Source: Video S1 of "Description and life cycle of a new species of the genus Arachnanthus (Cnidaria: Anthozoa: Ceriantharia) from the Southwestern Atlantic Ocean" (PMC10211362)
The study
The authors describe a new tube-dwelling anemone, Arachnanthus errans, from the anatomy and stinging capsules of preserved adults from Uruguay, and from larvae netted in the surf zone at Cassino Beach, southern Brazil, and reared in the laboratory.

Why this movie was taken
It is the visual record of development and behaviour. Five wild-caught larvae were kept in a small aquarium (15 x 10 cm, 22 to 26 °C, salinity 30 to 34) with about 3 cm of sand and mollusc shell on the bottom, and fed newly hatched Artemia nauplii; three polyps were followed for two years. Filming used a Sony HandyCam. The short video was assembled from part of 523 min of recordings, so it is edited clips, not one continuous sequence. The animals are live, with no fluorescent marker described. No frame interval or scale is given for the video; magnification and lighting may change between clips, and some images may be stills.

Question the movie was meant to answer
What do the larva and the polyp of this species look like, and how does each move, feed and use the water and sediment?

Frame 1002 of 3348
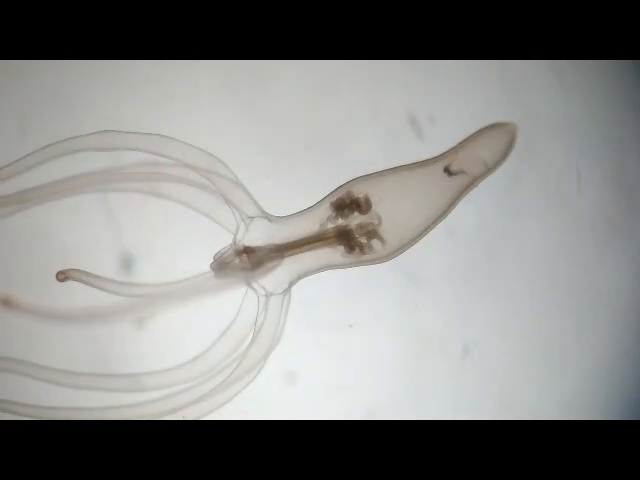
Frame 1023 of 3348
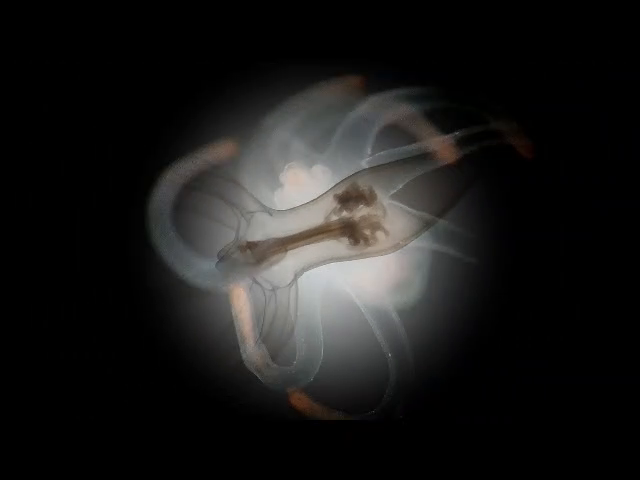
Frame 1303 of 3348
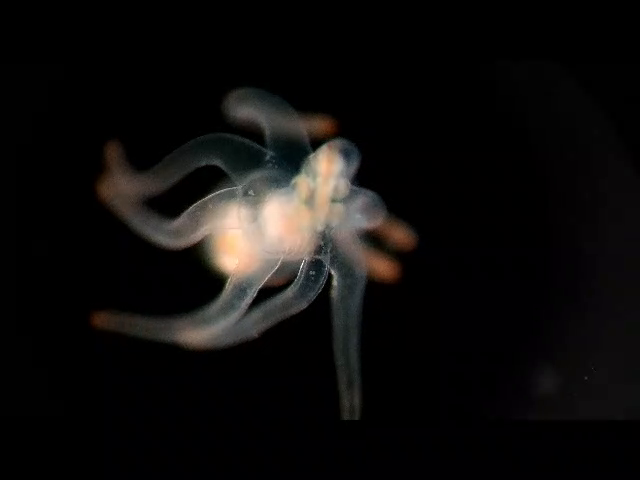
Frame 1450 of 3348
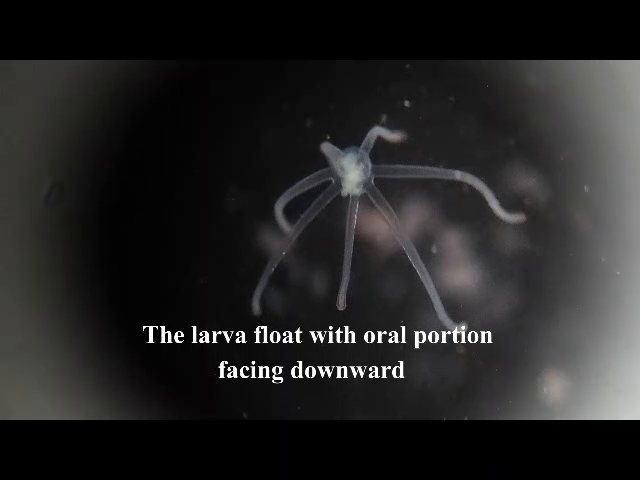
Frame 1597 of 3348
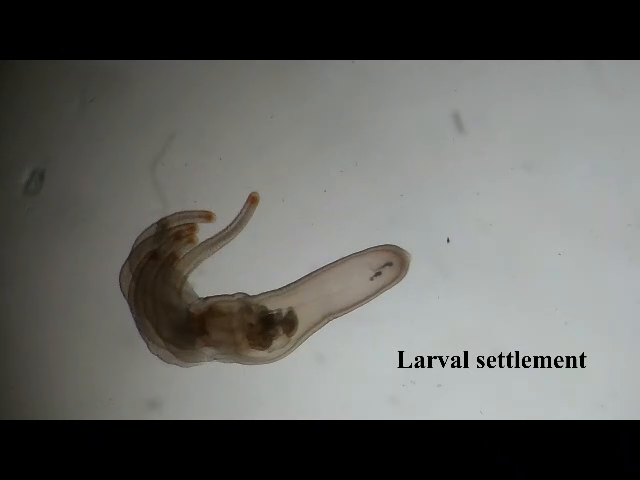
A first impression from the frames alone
Two dark threads move inside the aboral chamber, well away from the coiled filaments and out of step with the body wall. Seen: two short dark threads, captioned acontioids, lie in a clear chamber with no visible strand joining them to the filament mass. They separate and reorient around frames 1002-1023 while the column outline barely changes. Similar threads reorient at the same site in the settling larva (1527-1828). Known: Arachnanthus carries acontioids on certain mesenteries. Inference: they may bend by themselves, swing in ciliary currents on transparent mesenteries, or be loose. Ingested debris is a weaker alternative, because the pair recurs at the same place in two clips. An early, mobile, stinging-capsule-bearing thread at the end that may enter sediment first would raise the question of what it does before settlement.

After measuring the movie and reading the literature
Larval anemone's stalked gut threads swing and fold
Near the tail end of a tube-anemone larva, two dark threads hang by thin pale stalks from opposite sides of the gut wall and swing and fold more than the body around them, though what moves them cannot be told from this film.

What moves these threads cannot be decided from this film: flow in the gut is invisible and neither cilia nor muscle is resolved.

Late larvae of the tube anemone Arachnanthus errans carry two dark threads in the clear rear chamber of the gut. The first reader thought they had no visible connection and moved out of step with the body wall. The second point broadly holds; the first does not.

In the larva's own axes, each thread is a dense free rod on a thin pale stalk, and the stalks run to opposite body walls. A dip test inside the wall beat a control site in 43 of 43 frames on one side and 42 of 43 on the other, and in 35 to 41 of 43 when moved nearer the wall. Debris or loose pieces are therefore poor accounts. Threads appear in three of three late-larva clips, though only one is clear in the earliest. Stalks were measured in one clip.

In that clip the offset between the threads shifts by a median of 2.6 px per six frames where both are cleanly separated, against 0.5 px for the column half-width and 1.5 px for the filament mass. Including touching frames raises it to 4.0 px, which overstates it. Threads take L, S and hairpin shapes and sometimes point opposite ways. But they are not fully independent: only 8 of 23 clean steps are opposite in direction, and positions are weakly, positively correlated (0.26 in clean frames, not significant; 0.37 over all frames). A shared current could produce that. No rhythm was shown, and no clear same-time link with body width or bending, though one short clip is a weak test. In the settling larva one thread reverses while the other does not, but body roll complicates this. Frames 1002-1023 overlap a dissolve.

The paper already names the structures as acontioids at the end of one mesentery pair, visible at the terminal pore, and draws such hooks on three pairs in the adult. It does not mention their motion or stalks, which is what remains new. Sea-anemone acontia have longitudinal muscle and recoil, so mobility would not surprise.

I put passive swinging at about 0.5 and active bending at about 0.4. Tracer particles in the gut with high-magnification filming, then sections of the stalk, would decide. A role in settlement is speculation; no thread was seen leaving the pore in the frames examined.

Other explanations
1. Passive swinging in gut currents: for, flexible tether, same-direction movement in 15 of 23 clean steps; against, opposite pointing at some frames, which needs local eddies. About 0.5.
2. Active bending: about 0.4, evidence above.
3. Driven by body-wall contraction or stretch: against, no zero-lag association of thread offset with width or bend rate above a circular-shift null (r = 0.20, 0.28, -0.29; p = 0.62, 0.26, 0.13) and almost none with filament-mass distance (-0.05); but lagged correlations reach -0.42 (width, 5 samples) and -0.37 (bend rate), untested for multiple lags, and the naive bend-rate test gave -0.31, p = 0.036. Sole cause about 0.08.
4. Roll or projection: likely contributor in 1525-1690; in the conical clip stalks stay on opposite sides. About 0.05.
5. Debris, loose pieces or parasites: against, wall stalks and recurrence. About 0.04.
6. Editing artefact: only 1009-1023; motion is present for 280 frames before. About 0.01.

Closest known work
Nearest: PMC10211362 (source, opened): the same threads at the same place. Left as new: that they swing and fold relative to the body, and the visible wall stalks.
PMC5322752 (Exaiptasia acontia, opened): threads from mesentery edges near the pedal disc, with longitudinal muscles that recoil them; ejection and retraction in a polyp. Same kind of organ, different group, stage and movement.
PMC5904562 (A. lilith, opened) and PMC7394777 (catalogue, opened): which adult mesenteries carry acontioids; no live larval motion in the passages read.
PMC3145771 (motile bodies in coral gut canals, opened): foreign cell masses, do not match tethered threads.
PMC12861831 (pelagic tube-anemone larvae, opened): no acontia in the passages found.
Older cerinula monographs were not reachable and may describe this.

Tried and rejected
Full independence of the threads: narrowed, only 8 of 23 clean steps are opposite. Median step of 4.0 px: inflated by merged frames, 2.6 px in clean ones. Rhythm: not above AR(1) noise. Two stalk detectors failed on wall shading and missed stalks visible by eye, so their results (one came out near<far in most frames) do not count; a fixed-row dip test with a control site replaced them. Frames 1002-1023 as key evidence: dissolve. Tracking after about 1777: out of focus. Nine searches found no report of live acontioid motion in a tube-anemone larva; weak evidence, since older works are not covered.

